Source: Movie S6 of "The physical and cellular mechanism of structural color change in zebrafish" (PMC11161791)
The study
The authors use scales taken from wild-type adult zebrafish to study iridophores, cells whose color comes from light reflected by stacks of thin guanine crystals inside them. They ask what cellular machinery and signals control that color, using the stress hormone norepinephrine (NE), already known to change the color of zebrafish skin stripes, together with other drugs.

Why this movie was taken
It is part of the tests of whether intracellular cAMP has a role. An isolated scale was pretreated with NE (for 10 min, according to the text), the NE was washed out, and adenosine, used to raise intracellular cAMP, was applied (drugs at 10 µM). It is a single-panel color time-lapse. No fluorescent marker is described for it: the colors are those of light reflected by the iridophores, and areas that reflect little look dark. The printed clock runs from 00:00 to 19:37, apparently min:s, about 2.7 s per frame. Whether 00:00 is the exact moment of adenosine addition is not stated. No scale bar is visible.

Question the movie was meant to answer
Does adenosine affect the color of iridophores that were pretreated with NE, and if so, how, when and where on the scale?

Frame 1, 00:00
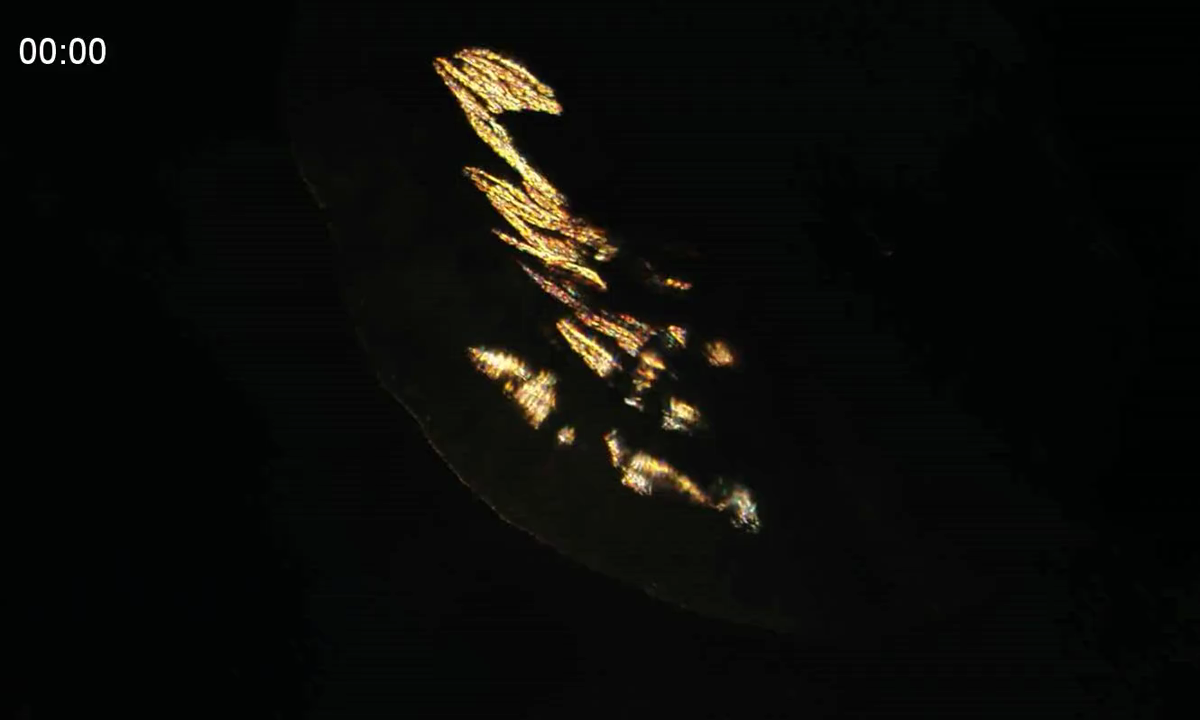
Iridophores lie in patches on this isolated scale, set back from its free edge. Each holds stacks of thin guanine crystals separated by cytoplasm. Light reflected from successive crystals interferes, so crystal spacing and tilt select the reflected wavelength, and a change in color reports a change in the geometry of the stacks. In zebrafish and related fishes, NE shifts stripe iridophores from short toward long wavelengths. Work on these cells links this to coordinated crystal tilting that involves microtubules and dynein. NE probably acts through adrenergic receptors that lower cAMP. Adenosine, probably through receptors that stimulate adenylyl cyclase, should push cAMP back up, so the test is whether that reverses the NE state after washout.

The iridophores now appear to be in the NE-shifted state: nearly all reflect long-wavelength light, yellow to orange, with little blue. The state is not uniform. The long upper bands are the most evenly yellow, one strand in the middle is dimmer and redder, and some islands closer to the scale edge are paler, with mixed fine speckle, suggesting local differences in crystal geometry or viewing angle. The dark areas between patches reflect little, so any cells there would go unseen. Without a pre-NE frame, NE's effect here is inferred.

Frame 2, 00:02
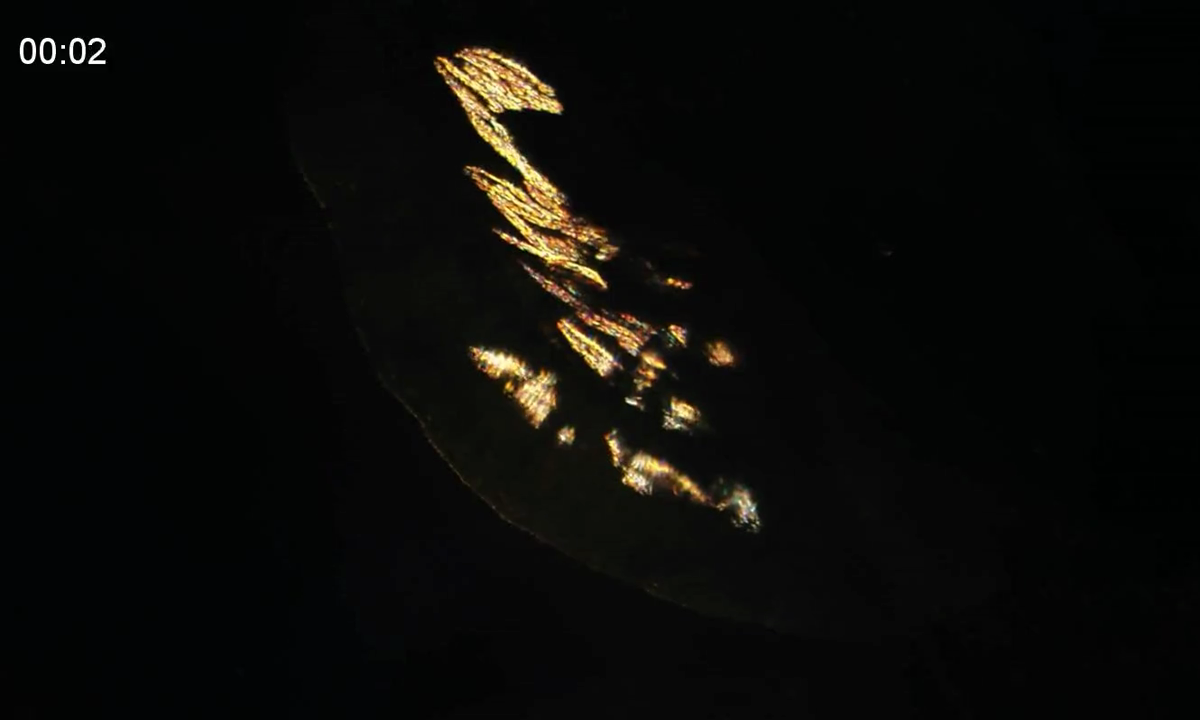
The iridophores have not visibly responded over these first two to three seconds. The upper bands still reflect yellow, the middle strand stays dimmer and redder, and the paler islands nearer the scale edge keep their mixed speckle, so the guanine stacks are holding the same spacing and tilt in every patch.

This stillness suggests the long-wavelength state is stable on a scale of seconds after NE washout, but it says nothing yet about adenosine. If the drug has just arrived, it must still reach its receptors, cAMP must build up, and any motor-driven reorientation of crystals would follow that; if it has not been added, this is simply baseline. Either way, the frame gives a useful reference: the patch-to-patch differences persist between frames, so they reflect real local differences rather than flicker, and a later shift should be judged against each patch's own starting color.

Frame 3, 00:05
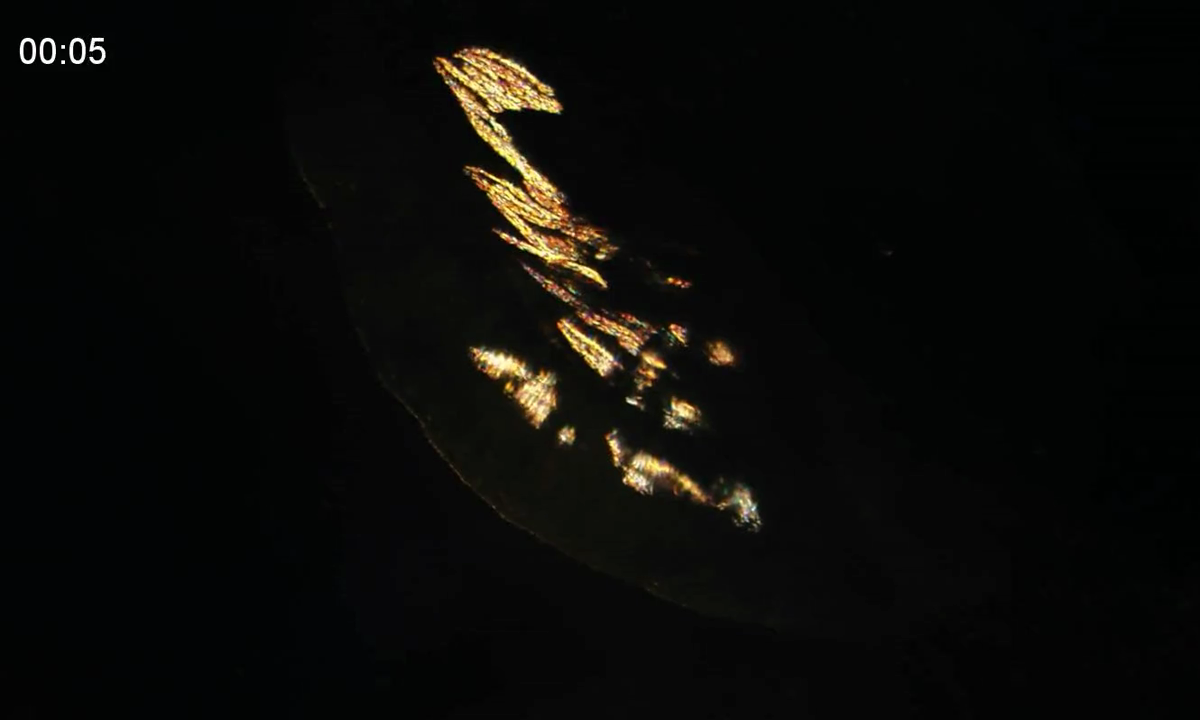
The iridophores are still holding their long-wavelength state about five seconds into the recording. The upper bands, the dimmer, redder middle strand and the paler islands toward the scale edge each keep the color they started with, and the fine speckle within them shows no consistent drift toward shorter wavelengths. The crystal stacks have therefore not measurably changed spacing or tilt in any patch, and no region is leading a response.

NE has been washed out, so the persistence means that removing the hormone does not make the stacks spring back within seconds. Either the low-cAMP signal probably outlasts the washout, or the crystals stay where the cytoskeleton left them until something drives them back. The frames cannot separate these, and a few seconds is too short to judge whether adenosine acts.

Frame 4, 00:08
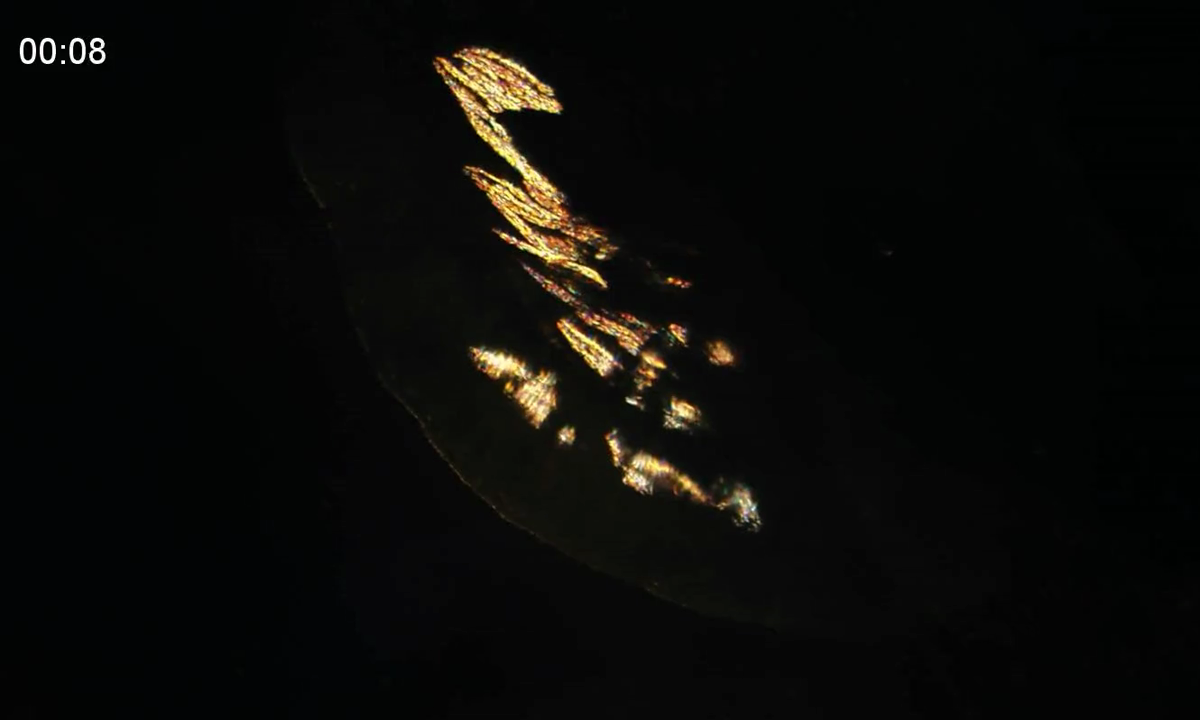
The iridophores still hold their long-wavelength state at about eight seconds: the upper bands stay yellow to orange, the middle strand stays redder, and the paler islands toward the scale edge keep their mixed tones. Within the bands, even the fine streaks of yellow and red keep their places, so the guanine stacks are neither drifting together nor visibly reorienting cell by cell.

No patch is responding ahead of the others, including small isolated ones, so there is no sign yet of a drug front crossing the scale or of a more sensitive group of cells. If adenosine is already present, any rise in cAMP has not yet produced a visible change in crystal geometry. Because the time of addition is unknown, this still cannot distinguish a delay in signaling from a pre-drug baseline.

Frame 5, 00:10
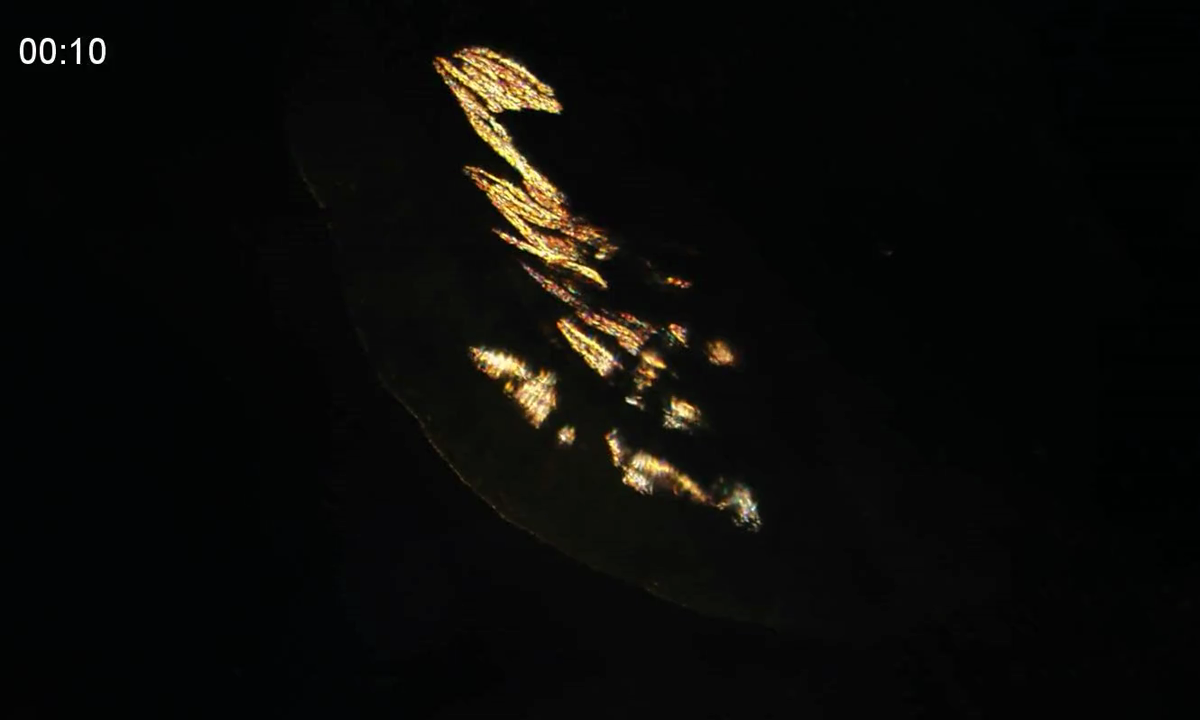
The iridophores have not visibly responded by about ten seconds. The bands still reflect long wavelengths, the middle strand stays redder than its neighbors, and the islands nearest the scale edge keep their pale, mixed reflection. Even at close range, the streaks inside individual patches keep their places and hues, with no shift beyond frame-to-frame flicker, so the guanine stacks are holding their spacing and tilt.

The scale itself is also steady, so a later color change could be read as crystals rearranging inside cells rather than tissue tilting under the light. The edge islands are probably as exposed to the bath as any other patch, yet they show no head start. If adenosine is present, its cAMP signal has not yet reached the crystal-moving machinery in a visible way; if it is not, these seconds extend the baseline.

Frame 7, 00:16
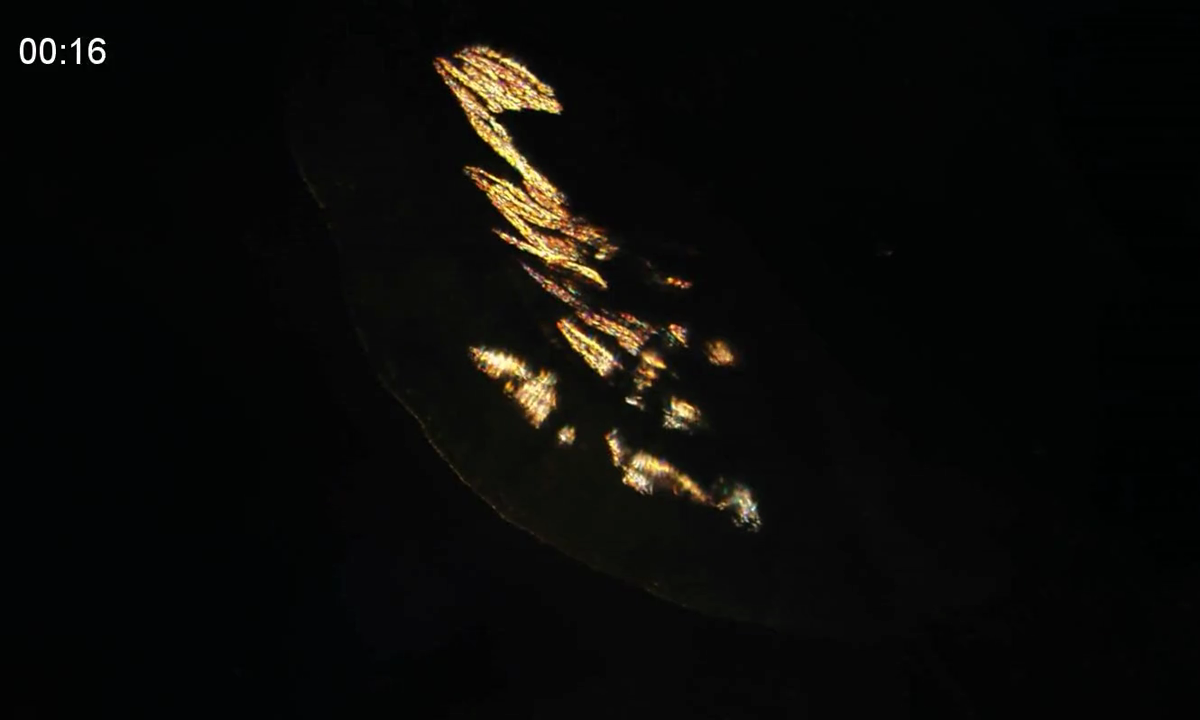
The iridophores show the first hint of leaving their starting state. Around 14 to 16 seconds the ends of the upper bands that face the scale's free edge begin to redden: at the tip of the uppermost patch and in the band below it, yellow gives up a little green reflection relative to red, by more than the flicker of the first ten seconds. To the eye most patches still look yellow to orange, and the fine streaks keep their places, so any change in crystal spacing or tilt is small and inside cells that are not moving.

A shift toward red is not a step backward. In a companion X-ray recording from this study, NE takes iridophores from blue through red to yellow, so a return from the NE state should begin by reddening. The roughly ten seconds of stillness beforehand could be a signaling delay after adenosine, but the addition time is unknown and passive release after washout could also start this way.

The edge islands look softer than the bands and may lie at a different depth, so their paler reflection may owe something to focus as well as crystal geometry.

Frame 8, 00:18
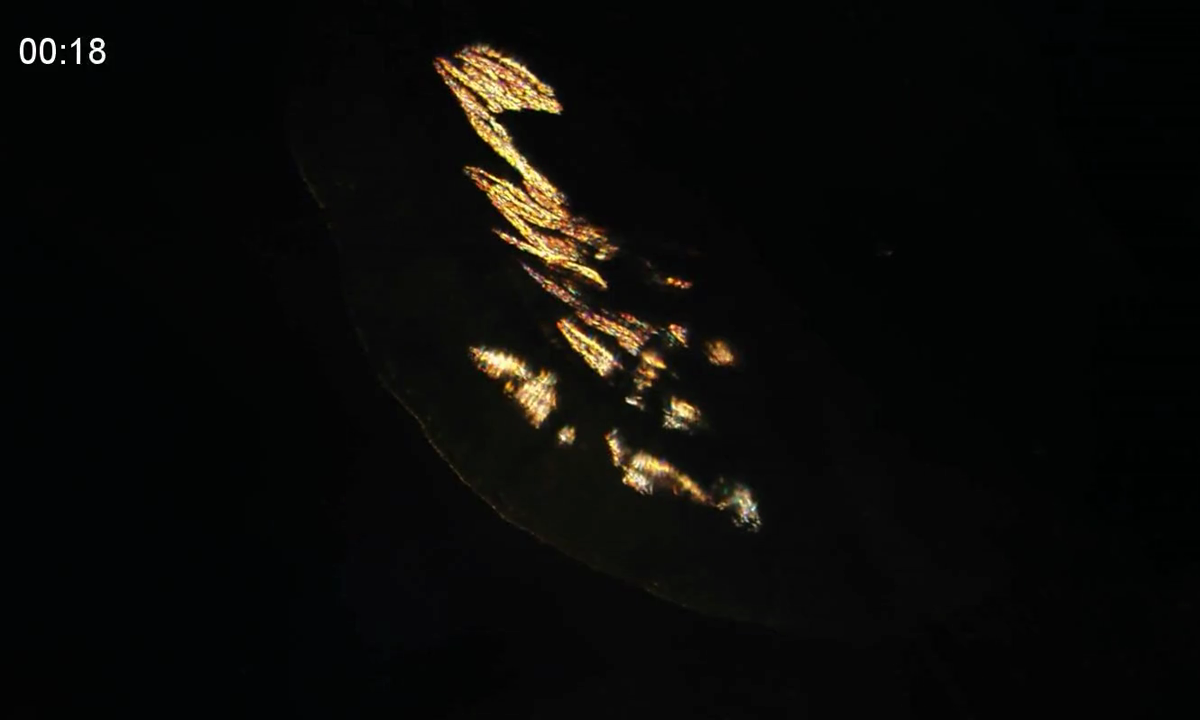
The iridophores are continuing to redden, slightly but in a consistent direction. The ends of the bands facing the scale edge lead: the tip of the uppermost patch has lost more of its green reflection and gained a trace of blue, and the lower band's tip is a deeper orange. Farther back in the bands and in the nearest edge island the same drift is only just starting, and the outermost end of the islands has not changed.

The fine streaks hold their places, so stacks are probably changing tilt or spacing within stationary cells rather than the scale moving under the light. That neighboring patches drift together, with a graded lead, fits a signal that has reached much of the scale, and argues against random flicker. Whether the signal is adenosine raising cAMP or the fading of NE signaling after washout cannot be told from this.

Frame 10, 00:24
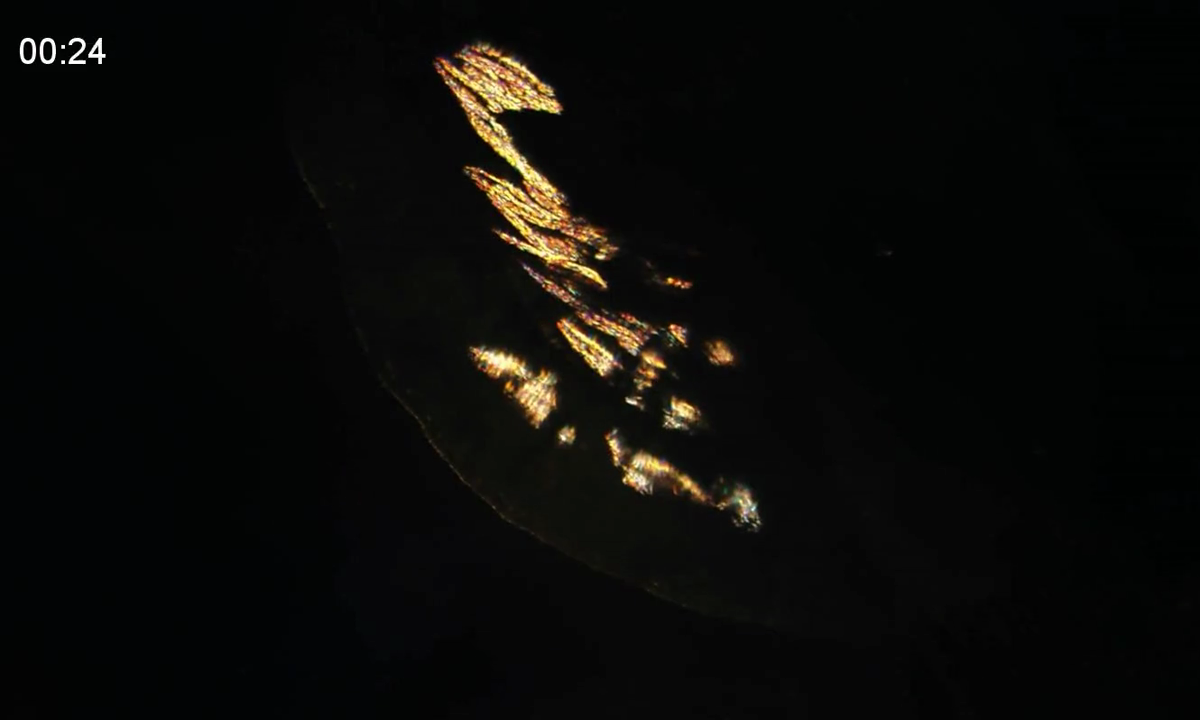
The iridophores have visibly started to leave the NE-shifted state. At the end of the uppermost patch facing the scale edge, yellow has given way to red and violet, with faint blue fringes along its upper margin, and the tips of the bands below are deeper orange. The middle strand's tip has gained blue. Away from these ends most patches are still yellow to orange, with only a slight reddening.

Yellow turning red before it turns blue retraces the order NE produces in this study's companion recording, so the stacks are probably tilting or respacing back along the same path. The stacks nearest the edge-facing ends of the bands lead, whereas islands lying even closer to the scale edge barely redden and the outermost does not change, so simple drug penetration from the edge does not explain the order.

The flat first ten seconds followed by a growing shift would suit a drug added just before recording and a short signaling delay. It is too short a baseline to rule out recovery from NE alone.

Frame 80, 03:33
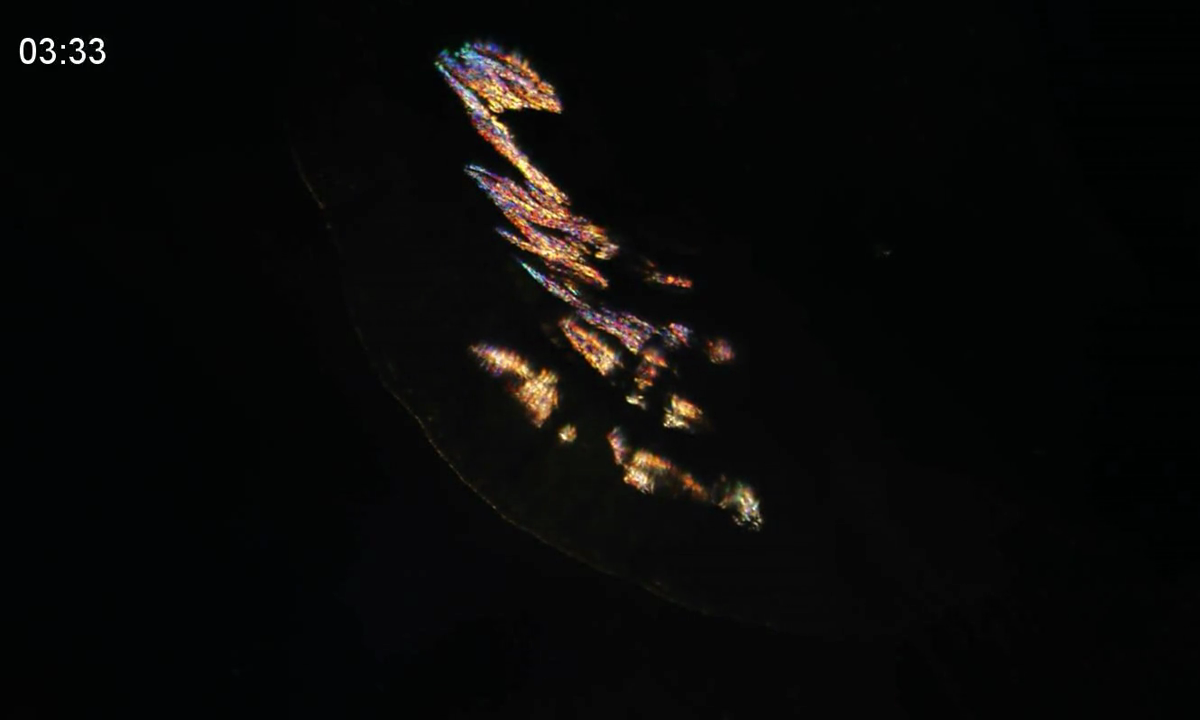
The iridophores are well into leaving the NE-shifted state. Since 00:24 the upper bands have gone from mostly yellow to a mix of orange, red, violet and blue, while patch outlines barely move, so the guanine stacks are changing geometry inside cells that stay put. This is the expected direction if adenosine raises cAMP and reverses the crystal tilt, but recovery after NE washout could look the same.

The response is graded. The band ends facing the scale's free edge are bluest, some nearly cyan, while their opposite ends have only reddened to orange. The tip of the nearest edge island has shifted about as much as those opposite ends and is turning pink, but the outermost island end has hardly changed, so drug access alone is a poor explanation. The strip linking the outer islands has reddened and lost nearly half its brightness, probably as its stacks turn away from the camera or out of the visible band.

The tips dimmed as they passed through red, then brightened again as they turned blue. The middle strand, redder at the start, is among the most shifted. If red lies between the NE yellow and resting blue, its stacks were probably already partway back. Little changes over the last ten seconds, so the process takes minutes.

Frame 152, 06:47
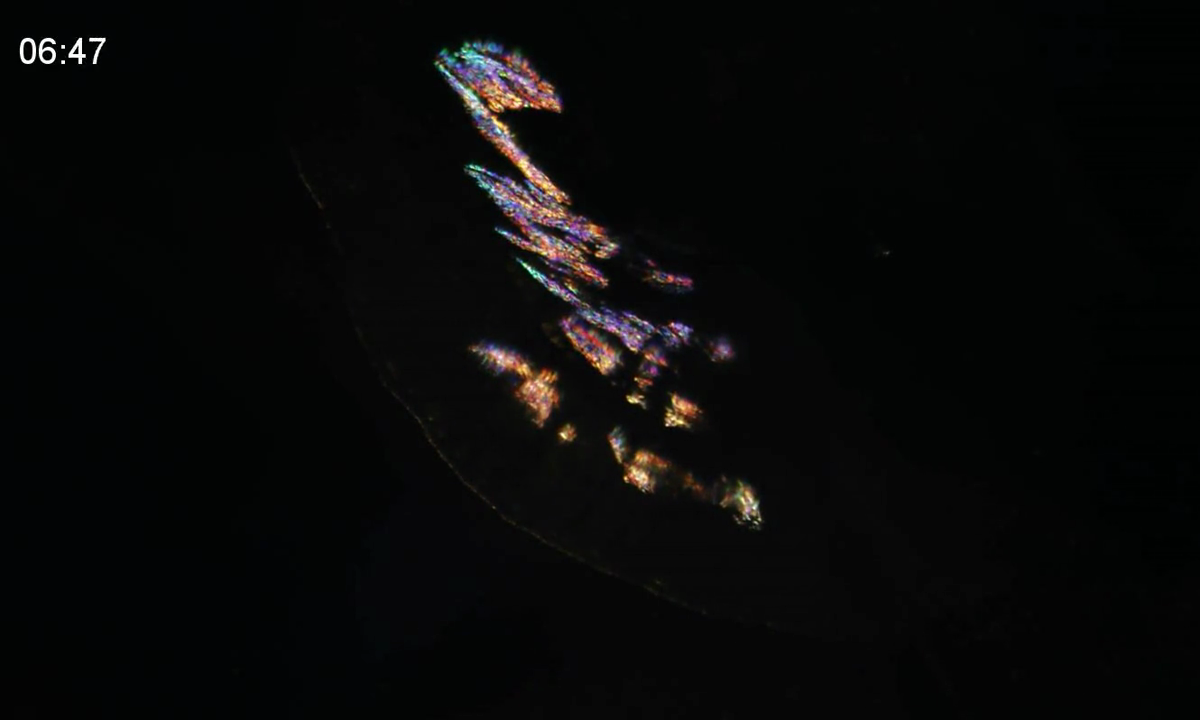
The iridophores are shifting away from the NE state at their fastest average pace so far, because the main bodies of the patches have now joined the tips. Violet and blue have spread along the upper bands, and the middle strand is mostly violet-blue. Small patches beside it have gone from orange-red toward magenta and violet. Patch outlines barely move, so the crystal stacks are probably being retilted or respaced inside cells that stay put.

The edge islands differ among themselves. The tip of the nearest one has turned violet-pink, keeping pace with the far ends of the bands, while its body has only reddened. One end of the outer islands is becoming bluish, the strip beside it continues to dim, and the outermost end stays yellow-white. The bands keep their gradient, with the ends away from the scale edge still warmest.

Band tips have gone from blue toward cyan-green, which is not a simple slide to shorter wavelengths. Stacks may reflect several interference bands, so hue is not a direct measure of spacing.

The continuing change fits a cAMP-driven reversal, but without an untreated washed scale, recovery from NE alone remains possible.

